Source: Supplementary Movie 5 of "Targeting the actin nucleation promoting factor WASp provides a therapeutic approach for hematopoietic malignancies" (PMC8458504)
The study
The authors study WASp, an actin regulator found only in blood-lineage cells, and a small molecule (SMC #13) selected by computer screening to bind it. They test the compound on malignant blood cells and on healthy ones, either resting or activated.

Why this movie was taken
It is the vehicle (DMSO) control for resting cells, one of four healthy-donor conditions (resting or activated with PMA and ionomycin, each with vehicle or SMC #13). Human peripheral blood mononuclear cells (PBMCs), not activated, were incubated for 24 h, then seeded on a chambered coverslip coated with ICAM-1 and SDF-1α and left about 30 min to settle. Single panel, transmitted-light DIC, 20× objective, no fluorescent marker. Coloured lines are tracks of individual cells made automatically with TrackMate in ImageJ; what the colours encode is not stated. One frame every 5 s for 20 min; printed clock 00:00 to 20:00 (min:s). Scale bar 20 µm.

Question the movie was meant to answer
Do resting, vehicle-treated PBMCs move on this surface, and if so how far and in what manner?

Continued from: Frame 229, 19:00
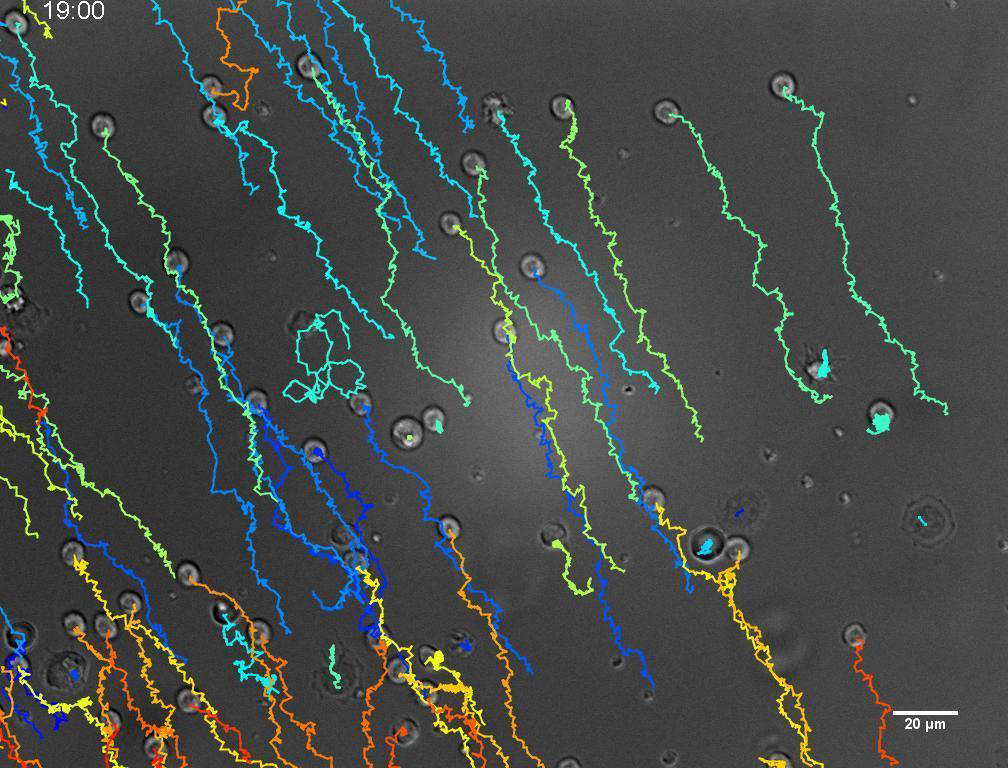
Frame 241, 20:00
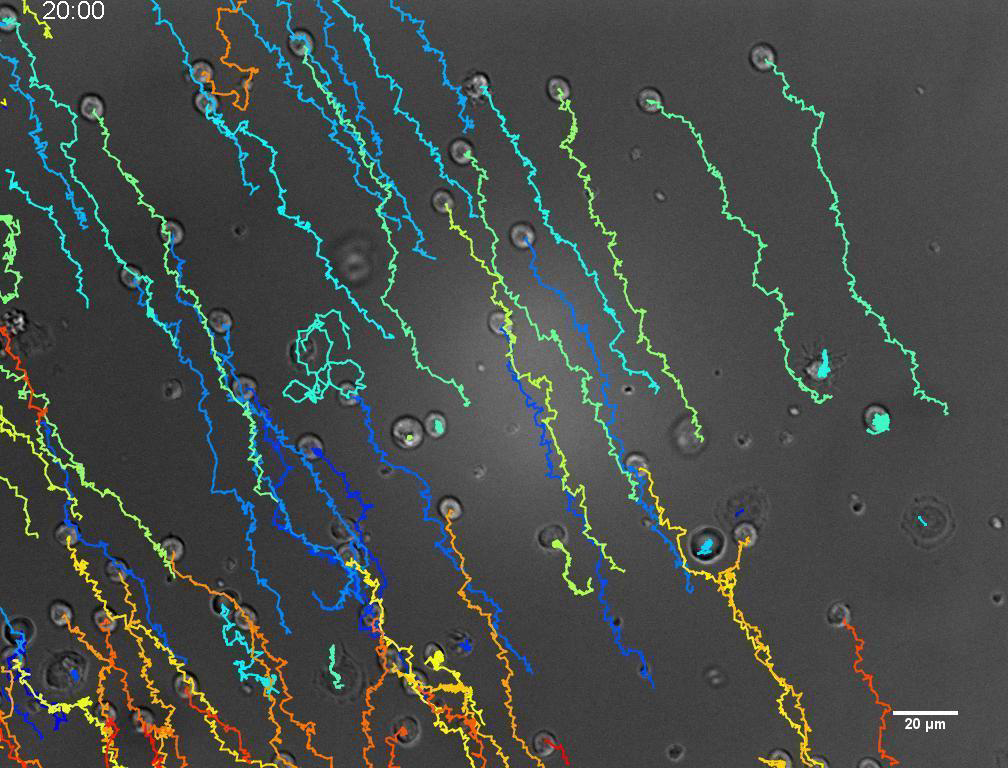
Fluid flow again shows itself directly. The two blurred bodies, probably cells still suspended above the coverslip, pass along the same heading, slowing from about 100 µm/min or more to roughly 35–70 µm/min as they sharpen into focus, as expected for cells sinking into slower fluid near the glass. The settled round cells, still unpolarised, move only about 2–12 µm, and the fragmented cell about 8 µm.

The granular cell keeps its broad lamella pointed upstream and advances another 6–7 µm against the flow, so it remains polarised and firmly attached. The looping crawler reverses again, shifting about 8 µm largely against the flow with a changing outline, so it too retains working adhesion and, presumably, actin-driven protrusion. The compact former upstream crawler moves about 5 µm downstream, matching its neighbour, so it is probably a passenger now. The passenger that slipped around the anchored cell now lies against a spread cell, while the round pair holds.

One spread, probably monocytic cell has not simply been anchored: over the whole movie it has crept about 9–10 µm against the flow, with a smooth rim in front and fine fibres trailing behind, while another has stayed put. Over 20 minutes, then, a small minority of these vehicle-treated cells crawl, most of them with little direction. Drift tracks exceeding 100 µm would overstate motility unless the flow is subtracted.

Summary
Lymphocytes settled on ICAM-1 with SDF-1α can use LFA-1 and CXCR4 to grip and to polarise actin, but most of these resting cells do neither visibly. From 00:00 to 20:00 the round majority stays compact and is carried along one heading at about 5–6 µm/min, alongside a fragmented, probably damaged cell and platelet-sized bodies. A round pair and most spread, probably monocytic cells stay put, which rules out stage drift. Suspended bodies sweep along the same heading around 13:55 and 19:00–20:00, slowing as they come into focus near the glass, so fluid flow is the likely cause.

A few cells crawl. One flattened cell makes a U-turn against the flow by 05:00, loops, rounds up at 12:30, spreads again by 13:55 and reverses once more at 20:00, finishing only about 13 µm from its start. Three other flattened cells turn in the first minutes; one then rounds up and stays attached. A compact cell moves against the flow around 12:30 and 16:30, then drifts from 19:00. From about 14:00 a granular cell, probably myeloid, advances behind a broad, lasting lamella, largely upstream. One spread cell creeps about 9–10 µm upstream in 20 min. Other round cells are apparently tethered, or deflected by anchored ones. Branched actin presumably drives the crawling, but nothing here shows WASp or actin directly.

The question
This movie answers it partly. Resting, vehicle-treated cells do change position, many by more than 100 µm in 20 min, but most of that is passive. The 07:30 and 20:00 frames show it best: round, unpolarised cells leave nearly parallel tracks between cells that hardly move. Active crawling is uncommon and slow (about 4–6 µm/min). It is usually poorly directed, as the closed loops at 12:30 and 16:30 show; the granular cell is the exception. Raw track length or displacement therefore overstates motility. The paper's movies of resting cells with SMC #13 and of activated vehicle cells show similar parallel streams, at about 5–6 µm/min, so the drift probably belongs to the assay rather than to a treatment. The true active fraction remains uncertain, because a cell crawling downstream would look like a passenger. One field cannot tell us about activation, SMC #13 or WASp.

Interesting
1. Similar round cells differ in attachment. The pair stays for 20 min while neighbours drift, and the cell in the tight knot first crawls as a flattened cell, then rounds up by 05:00 and holds its place for the remaining 15 min. Round shape therefore does not mean loose. They may differ in LFA-1 affinity, contact area or cell type. I am confident of the difference, not the cause. Test with subset markers, an antibody to high-affinity LFA-1, LFA-1 blockade and stepped flow.

2. The looping crawler turns repeatedly and pauses without detaching, while the granular cell keeps one broad front for minutes. The contrast is clear; that it reflects how stably each cell polarises its actin is moderately likely. Test with lineage markers and live actin and Cdc42 reporters, with and without an SDF-1α gradient.

3. Several crawlers go against the flow for a time. In other work, naïve and effector T cells crawl upstream on ICAM-1 with SDF-1α, through LFA-1, at 8 dyn/cm², while neutrophils went downstream (PMC10651737). By a rough estimate the drift here implies a stress thousands of times weaker, so flow sensing is unlikely; upstream runs stand out because downstream ones are hidden. Test by removing the flow, reversing a controlled one, and blocking LFA-1.

